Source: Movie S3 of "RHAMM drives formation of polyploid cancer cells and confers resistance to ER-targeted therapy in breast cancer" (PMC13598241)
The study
The authors use human ER-positive breast cancer cells (MCF7) made resistant to the ER degrader fulvestrant (MCF7 FulR), and mouse tumours. They test whether RHAMM affects cell cycle progression, division and DNA content, comparing control cells with RHAMM-knockdown cells.

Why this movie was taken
It is one of a set of live recordings used to follow individual cells through the cell cycle. The cells here are MCF7 FulR shNC, the control carrying a non-targeting hairpin, so RHAMM is not knocked down. They express the FUCCI reporter: nuclei are red in G1 (mCherry-Cdt1), yellow at the G1/S transition and green in S/G2/M (mVenus-Geminin); nuclei can also lack clear fluorescence. Fluorescence is merged with phase contrast in a single panel, with black borders at the sides. A red arrow added by the authors points to a cell of interest. A companion FUCCI movie was taken every 30 min; the interval for this one is not stated. No clock or scale bar is visible in the first and last frames.

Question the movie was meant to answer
How do the marked cell and its descendants progress through the cell cycle and divide, and what do their nuclei look like over time?

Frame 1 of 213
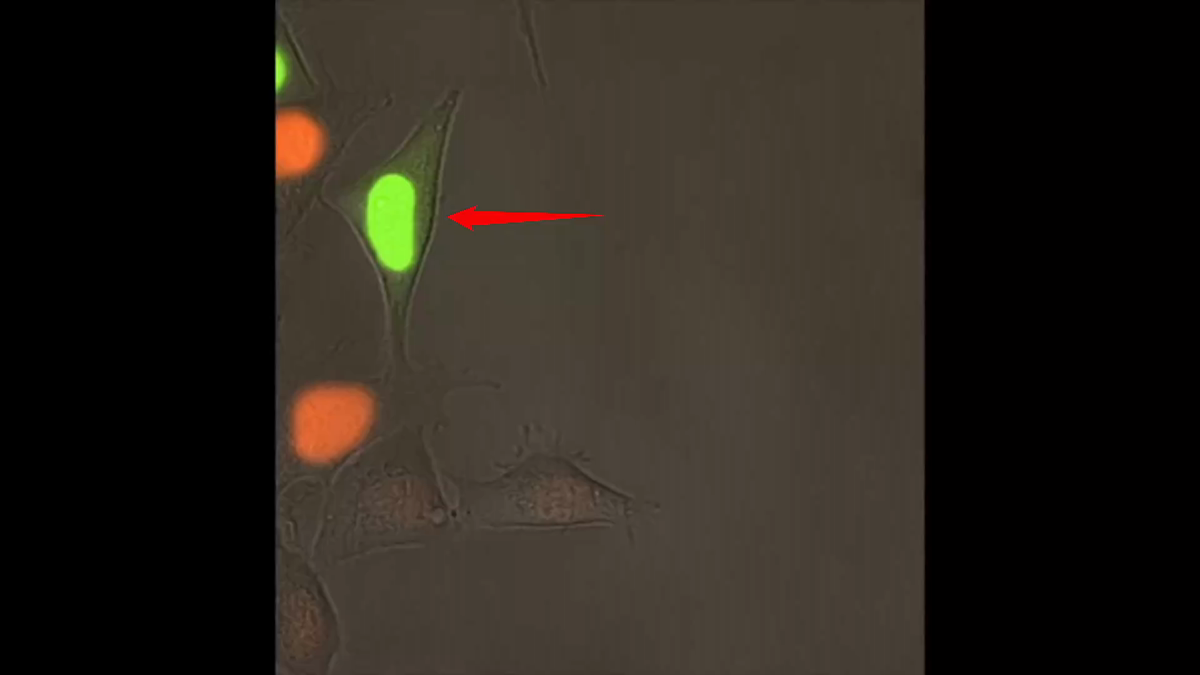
These are fulvestrant-resistant MCF7 cells, a line that has come to grow despite an ER degrader, and here RHAMM is left intact. In other work RHAMM associates with spindle microtubules and helps organise spindle poles, so this control shows how cycling and division run when it is present. FUCCI reads the cycle through protein destruction: mCherry-Cdt1 builds up in G1 and is degraded as S phase begins, whereas mVenus-Geminin accumulates from S phase until APC/C destroys it late in mitosis and keeps it low through G1.

The marked cell is in S or G2: Geminin fills its single, elongated nucleus, with a weak haze in the cytoplasm. It has not entered mitosis, since it is still spread and tapered with a smooth nuclear outline. The reporter alone cannot separate S from G2 or measure DNA content.

Its neighbours are out of phase, so the population is asynchronous. Two nuclei carry strong Cdt1, placing them well into G1, and another at the edge of view is Geminin-positive. Three flat cells have only faint Cdt1, probably early G1 with the reporter still accumulating; the two lying side by side could be recent sisters, but no division was seen. The cells border open substrate, leaving the marked cell room to spread and migrate.

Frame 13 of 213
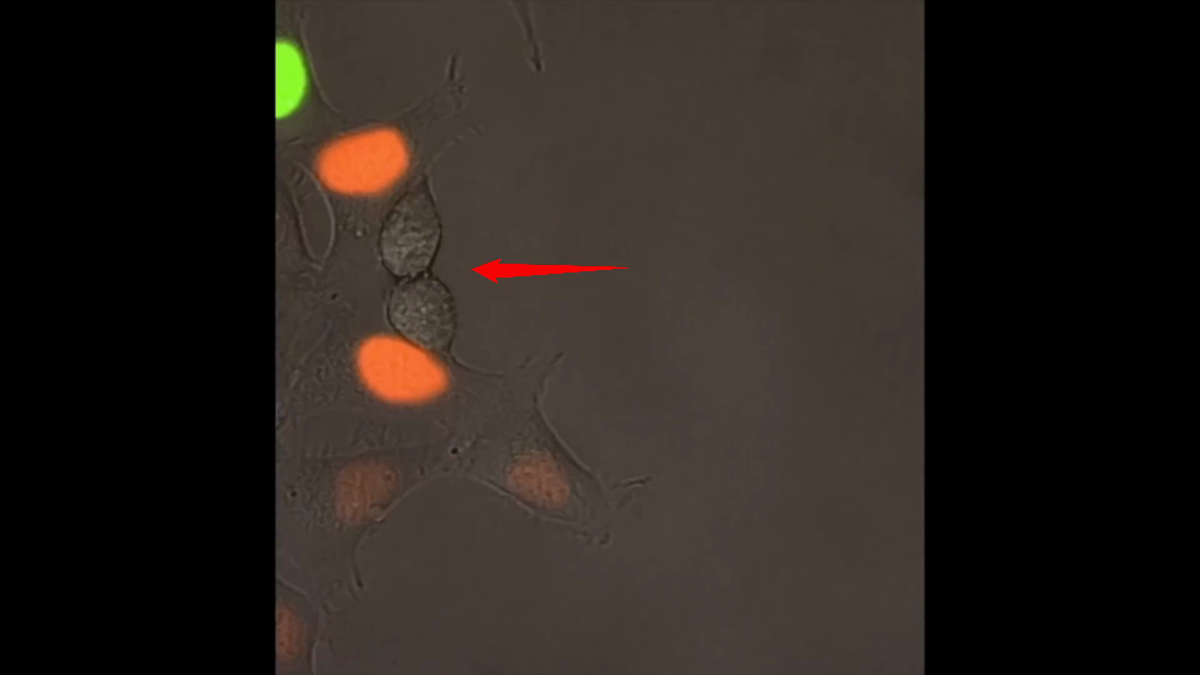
The marked cell goes through mitosis and splits into two daughters of similar size, so its earlier Geminin-filled nucleus was probably in late G2. It first rounds up, and Geminin spreads through the cell body, showing that the nuclear envelope has broken down. A pale bar across its middle is probably the metaphase plate, and a thin tail still ties it to the substrate. Geminin staying high fits an APC/C held back by the spindle checkpoint.

Next, two rounded daughters meet at a narrow cleft and lack both reporters. APC/C has presumably destroyed Geminin, while Cdt1 has yet to accumulate. They separate along the mother's former long axis, perpendicular to the bar, as expected of a bipolar spindle. Abscission cannot be judged. Each time point is held over several frames, so mitotic duration cannot be read.

The faint Cdt1 neighbours brighten modestly, supporting early G1.

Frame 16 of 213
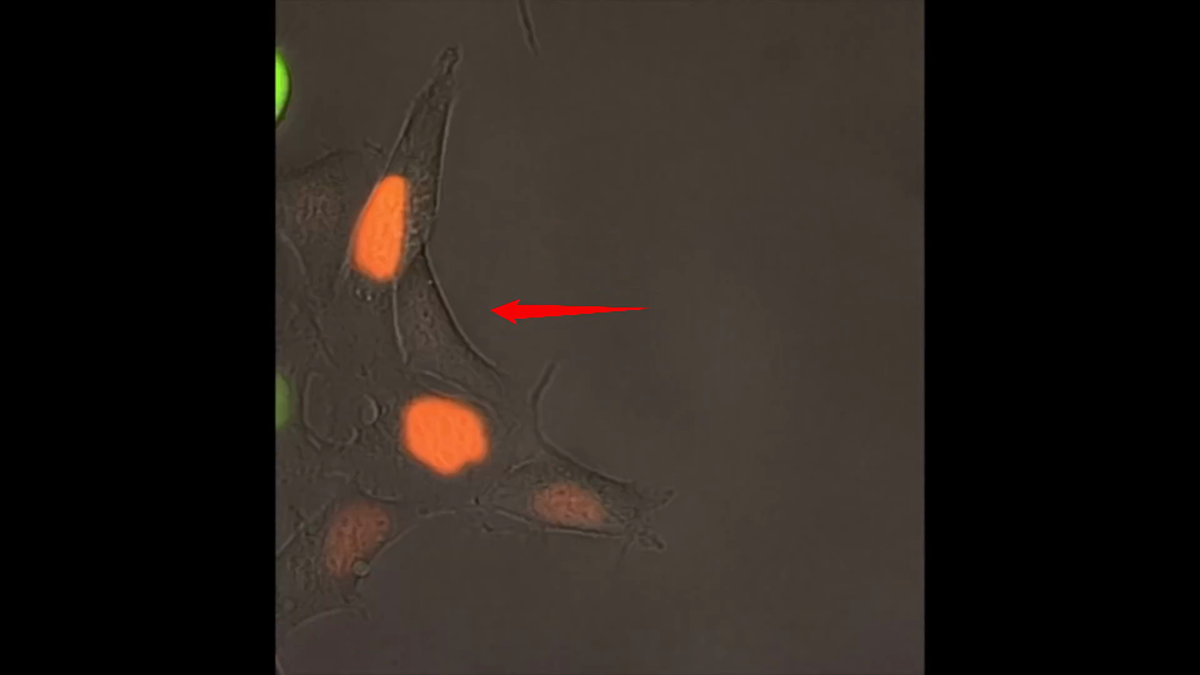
The two daughters leave mitosis and flatten back onto the substrate. Both lose their rounded outline within one recorded step: the lower one becomes a thin, tapered sheet with a faintly outlined nucleus, and the upper one is probably the granular, elongated body stretching away from its sister. As mitotic kinase activity falls, cells generally relax cortical tension and rebuild focal adhesions, which would allow this re-spreading. The sisters still meet at a narrow point, so abscission remains unresolved.

Both are apparently in very early G1. Geminin stays absent, and the lower nucleus shows at most a trace of Cdt1, fitting a reporter that must be newly made. The strong Cdt1 nucleus beside the upper daughter most likely belongs to the older G1 neighbour, whose nucleus has turned and elongated as the cells crowd together; overlap hides the daughter's own nucleus.

The two faint Cdt1 neighbours brighten again, by about a quarter, while the strong Cdt1 nuclei stay level. The gain is therefore their own, and it strengthens the reading that they are in early G1 with the reporter still accumulating.

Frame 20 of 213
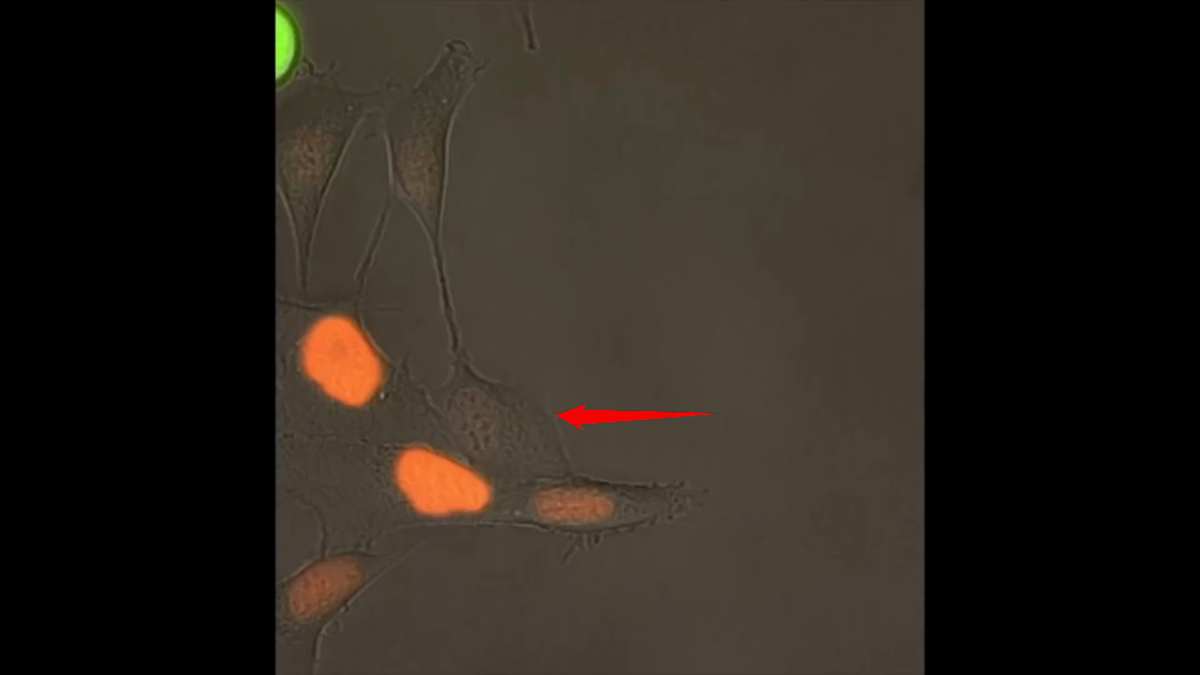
The sisters crawl apart and settle as two separate interphase cells in early G1. The upper daughter draws into a spindle-shaped body with a broad leading end, while the marked lower daughter spreads flat beside its Cdt1-rich neighbour. A long, thin strand still joins them. It could be a stretched intercellular bridge, which would mean abscission is incomplete, but a trailing adhesion is just as likely: the upper daughter sends a second strand toward an older neighbour, and a nearby unrelated cell has a similar tail.

The strong Cdt1 nucleus has moved clear of the upper daughter and exposed that cell's own faint nucleus, confirming that it belonged to an older G1 cell. Both sisters now show one rebuilt nucleus with weak Cdt1, slightly stronger in the upper cell, and no Geminin. APC/C is therefore probably still active while Cdt1 slowly accumulates. No micronucleus or second nucleus is evident in either, consistent with a clean bipolar division, though DNA content is not measured.

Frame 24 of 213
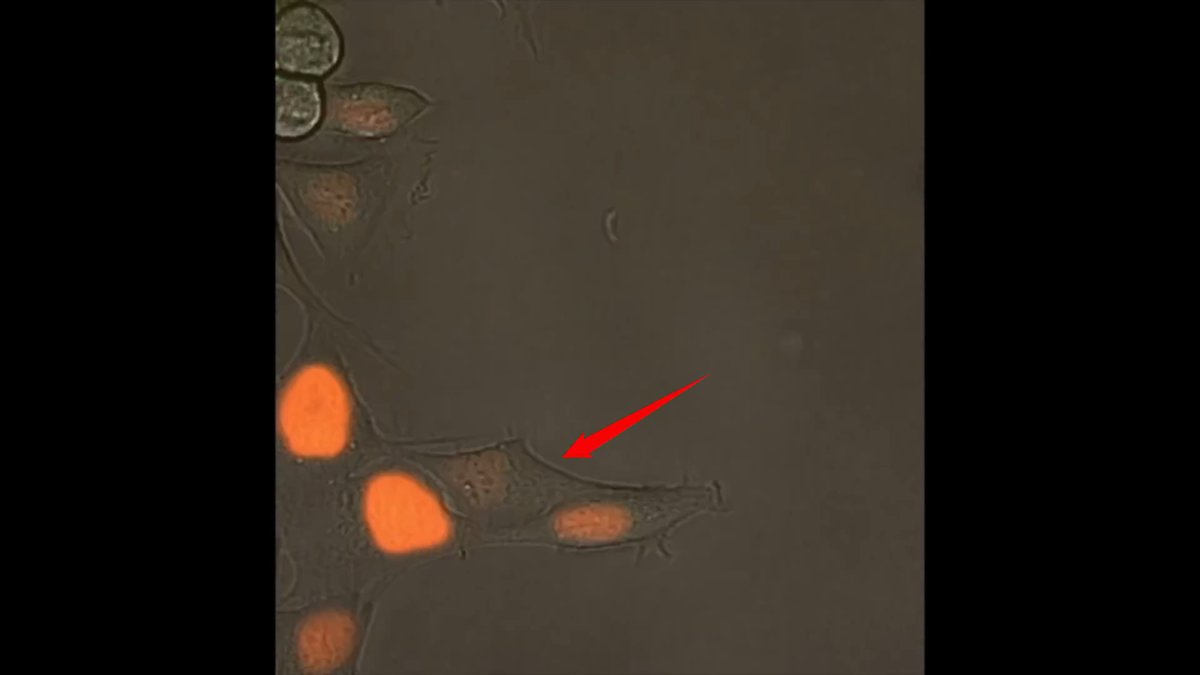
A second cell finishes mitosis at the edge of the group. The Geminin-bright cell there, only partly in view and last seen drawn in around its nucleus, is replaced by two rounded cells pressed together, both without Geminin, most likely its daughters. Its rounded metaphase was not caught, so mitotic entry and division both fall within one recorded step. As in the marked cell's division, APC/C has presumably destroyed Geminin before the daughters re-spread, and Cdt1 has not yet built up. A dark band across one of them may be condensed or re-forming chromatin.

The first pair of sisters is no longer joined by the long strand. Either abscission is complete or a trailing adhesion has let go. The upper sister is probably one of the two weakly Cdt1-positive cells near the new pair, but the cells moved too far between recorded time points to say which.

The marked daughter draws in its former apex and packs between its older neighbours, with one intact nucleus and still only weak Cdt1. The tapered neighbour beside it gains Cdt1 modestly, which fits progress through G1. The strongly Cdt1-positive cells show no Geminin, so neither has visibly begun S phase.

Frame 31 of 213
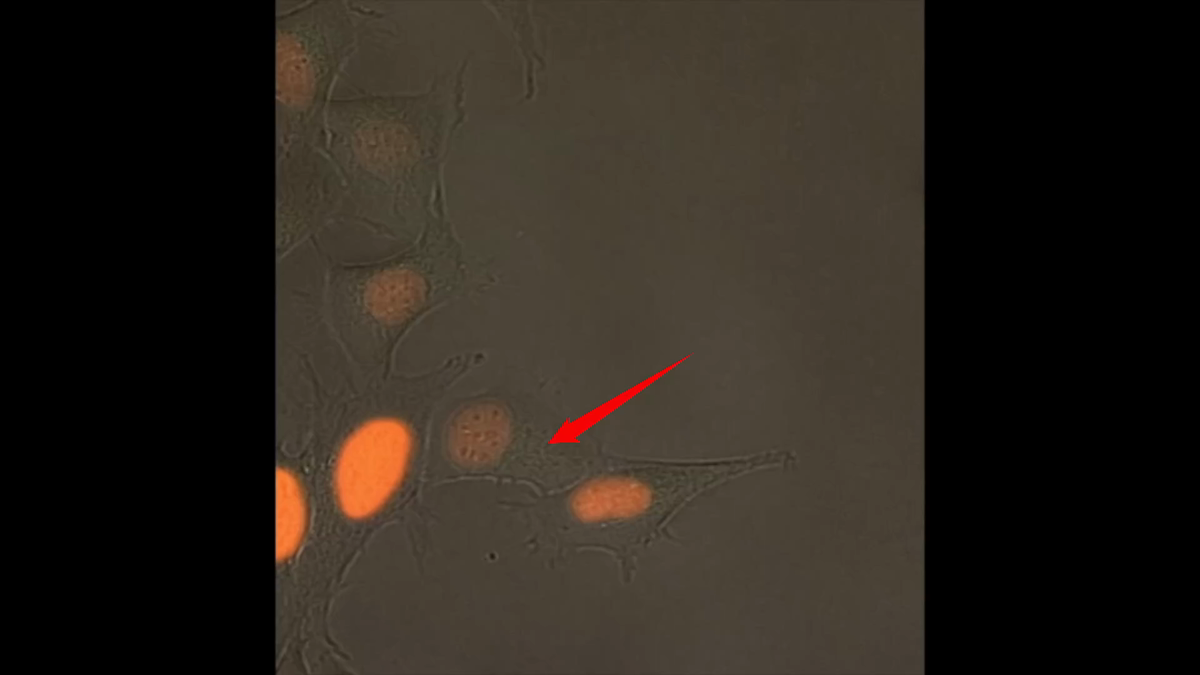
The marked daughter moves slowly through early G1 as it spreads. Its single nucleus is now rounder and apparently broader, with modestly higher Cdt1 and no Geminin, so new reporter is accumulating while APC/C probably keeps Geminin low. Distinct dark spots inside are probably nucleoli, consistent with an active interphase nucleus. The tapered neighbour also gains Cdt1 and stays ahead of it in G1.

The second mitotic pair is no longer rounded up in view. Three flat cells with weak Cdt1 now lie in that region, where there were two, so at least one is probably a re-spread daughter, although cells could also have moved across the edge of view.

The adjacent older cell's Cdt1-rich nucleus becomes waisted and then a smooth oval while staying single. This is reversible deformation, probably from cytoskeletal forces as the cells pull and crowd, not division. It remains in G1; its persistently strong Cdt1 could mean a long G1 or a pause, which FUCCI cannot separate.

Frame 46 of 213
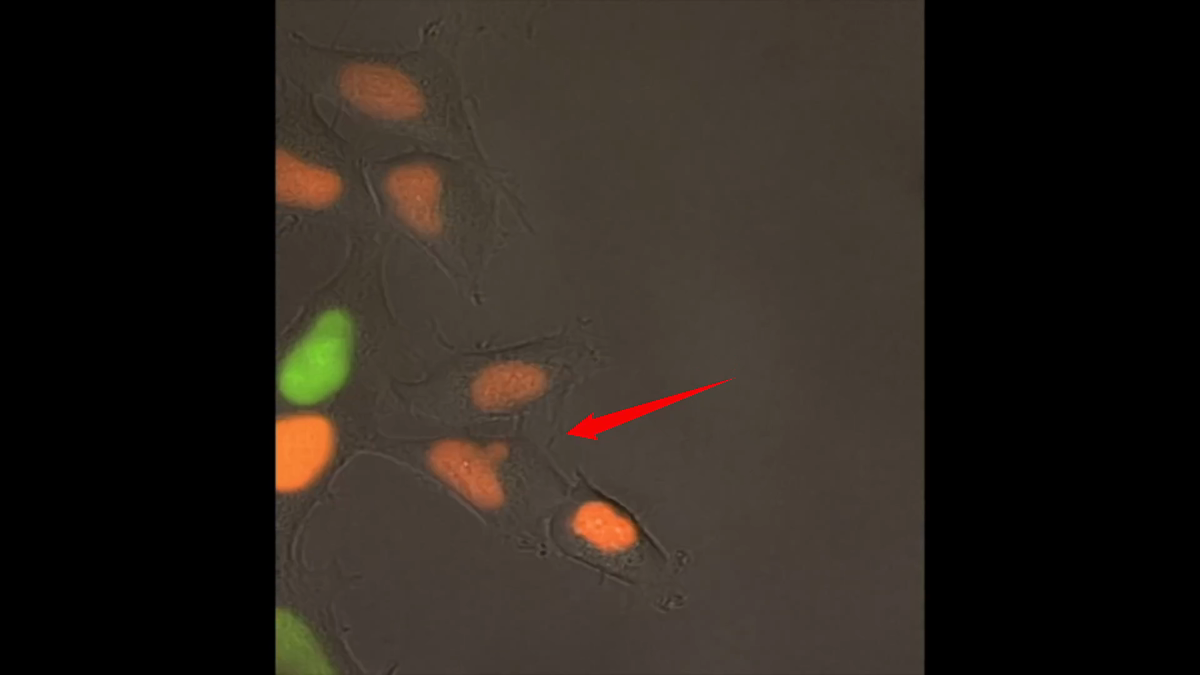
The marked daughter stays in G1 while its nucleus is strongly deformed. Cdt1 roughly doubles and Geminin remains absent, but the rounded nucleus flattens on the side facing the granular cytoplasm, then notches, and ends with a small lobe still joined to the main body. Because it emerged round from mitosis, the lobing arises in interphase. Cytoskeletal or centrosomal forces probably indent a pliable nucleus as the cell elongates and migrates, although a lamina defect or true nuclear bud is possible. It is not a separate micronucleus.

The older G1 cell at the edge crosses into S phase: its strong Cdt1 gives way to mixed signal, then Geminin alone, as Cdt1 is degraded and APC/C activity falls. So that cell was not arrested; its neighbour remains Cdt1-rich.

A Geminin-positive S/G2 cell enters from outside the view, and a weakly Cdt1-positive cell crawls alongside the marked daughter. The tapered neighbour contracts, and its brighter Cdt1 in the last step is matched by a smaller nucleus, so that late gain mostly reflects compaction rather than new reporter.

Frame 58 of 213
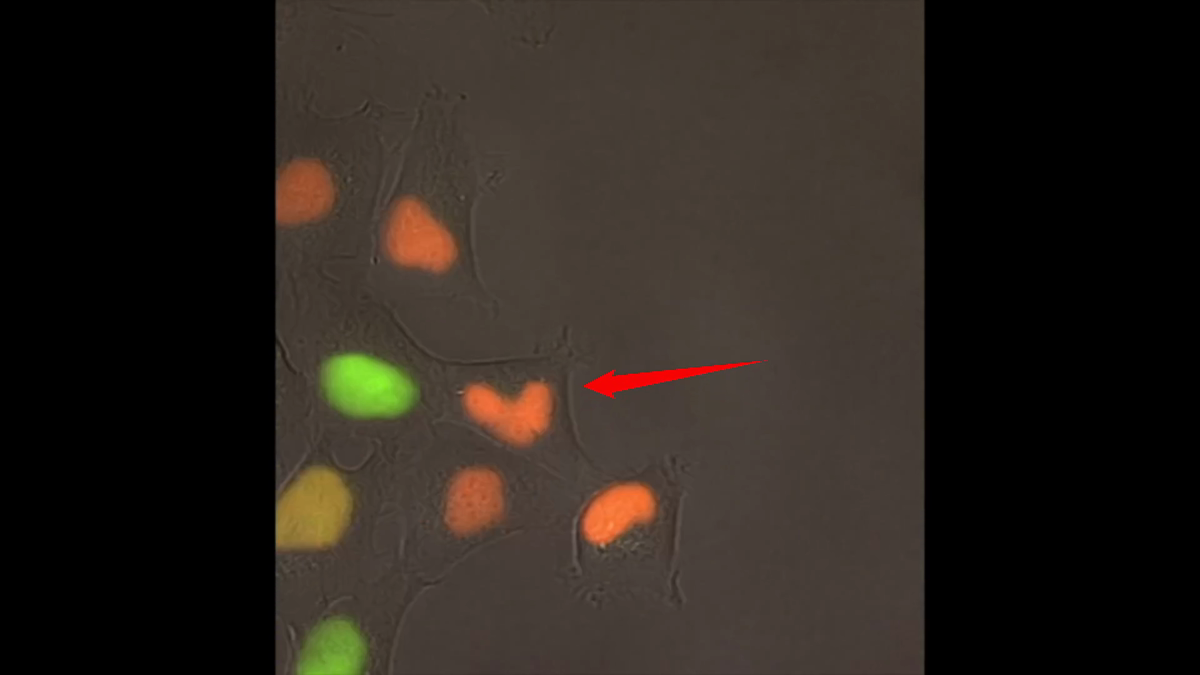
The marked daughter advances through G1 with a deeply bent nucleus: Cdt1 strengthens and Geminin stays absent, though the rise is sharpest as the cell contracts, so compaction probably adds to it. The earlier small lobe does not pinch off. As the cell pulls in and then re-spreads, the nucleus becomes a continuous V cupped around granular cytoplasm. This makes a detaching bud less likely and favours sustained indentation, perhaps by the centrosome, Golgi and their microtubules. The tapered neighbour re-spreads and its nucleus also ends concave toward its granular region, so the shaping is not unique to the marked cell. Its Cdt1 remains strong in the broader nucleus, supporting real G1 accumulation.

The remaining older Cdt1-rich cell reaches G1/S, its signal becoming mixed as Cdt1 falls and Geminin appears; it too was not permanently arrested. Geminin brightens in the S/G2 cells, consistent with continued progress. The weakly Cdt1-positive companion passes the marked cell and lags behind in G1.

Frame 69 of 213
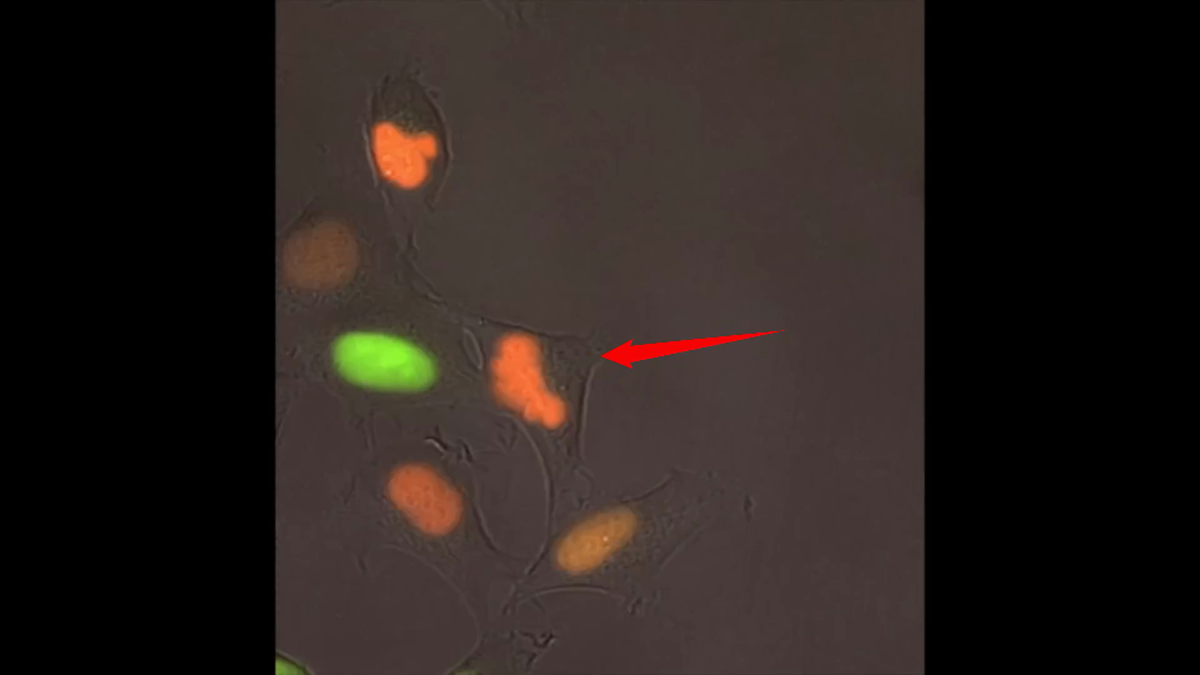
The tapered neighbour reaches G1/S ahead of the marked daughter. Its Cdt1 falls in two recorded steps and the signal becomes mixed, so Cdt1 is probably being degraded as APC/C activity drops and Geminin begins to accumulate. Its concave nucleus straightens and then becomes a smooth oval as the cell extends in a new direction, so strong indentation was reversible and did not block progress toward S phase.

The marked daughter remains in G1, with strong Cdt1 and no clear Geminin. Its V-shaped nucleus partly opens into a bent, furrowed body, still in one piece and still hollowed on the side facing granular cytoplasm. Persistent folding probably reflects continuing cytoskeletal pushing on a pliable envelope, though weakened lamina is possible. An upper neighbour's nucleus becomes similarly notched beside its granular cytoplasm as that cell contracts, which again argues against a defect unique to the marked cell.

The cell nearer the edge dims in Cdt1, possibly approaching S phase, but Geminin is not clear there.

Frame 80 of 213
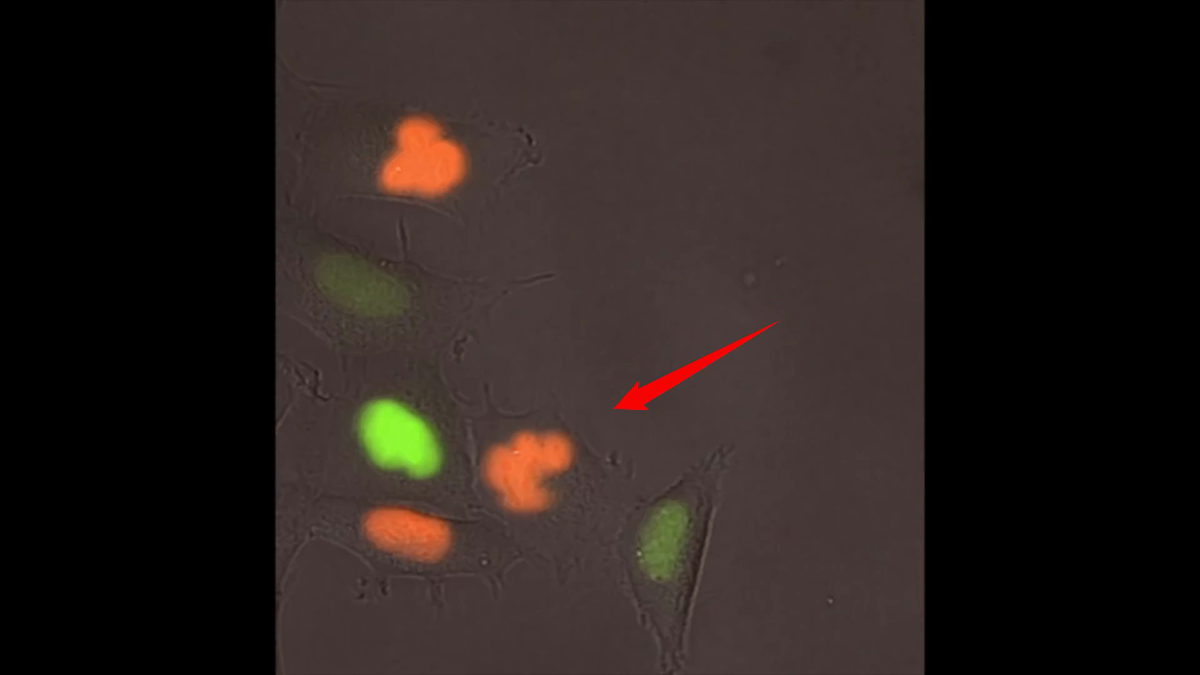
Two neighbours commit to S phase while the marked daughter stays in G1. The tapered cell's mixed signal shifts stepwise to Geminin alone as its remaining Cdt1 is degraded, completing G1/S. The dim cell nearer the edge makes the same switch at a lower reporter level, confirming that its fading Cdt1 signalled S-phase entry.

The marked daughter keeps strong Cdt1 and shows no Geminin, so APC/C is probably still active. Its bent nucleus folds into a C around granular cytoplasm. A small, dimmer lobe nearly separates at one end, then is no longer distinct after the next recorded step. It may have been a thin bleb drawn back in, or the nucleus may have turned; no lasting micronucleus is seen.

The upper G1 neighbour's nucleus becomes three-lobed even as its cell spreads, so contraction alone does not explain lobing. The bright S/G2 nucleus also acquires a notch, so indentation is not confined to G1. Pliable envelopes under cytoskeletal load remain likely, though lamina weakness across this line is possible.

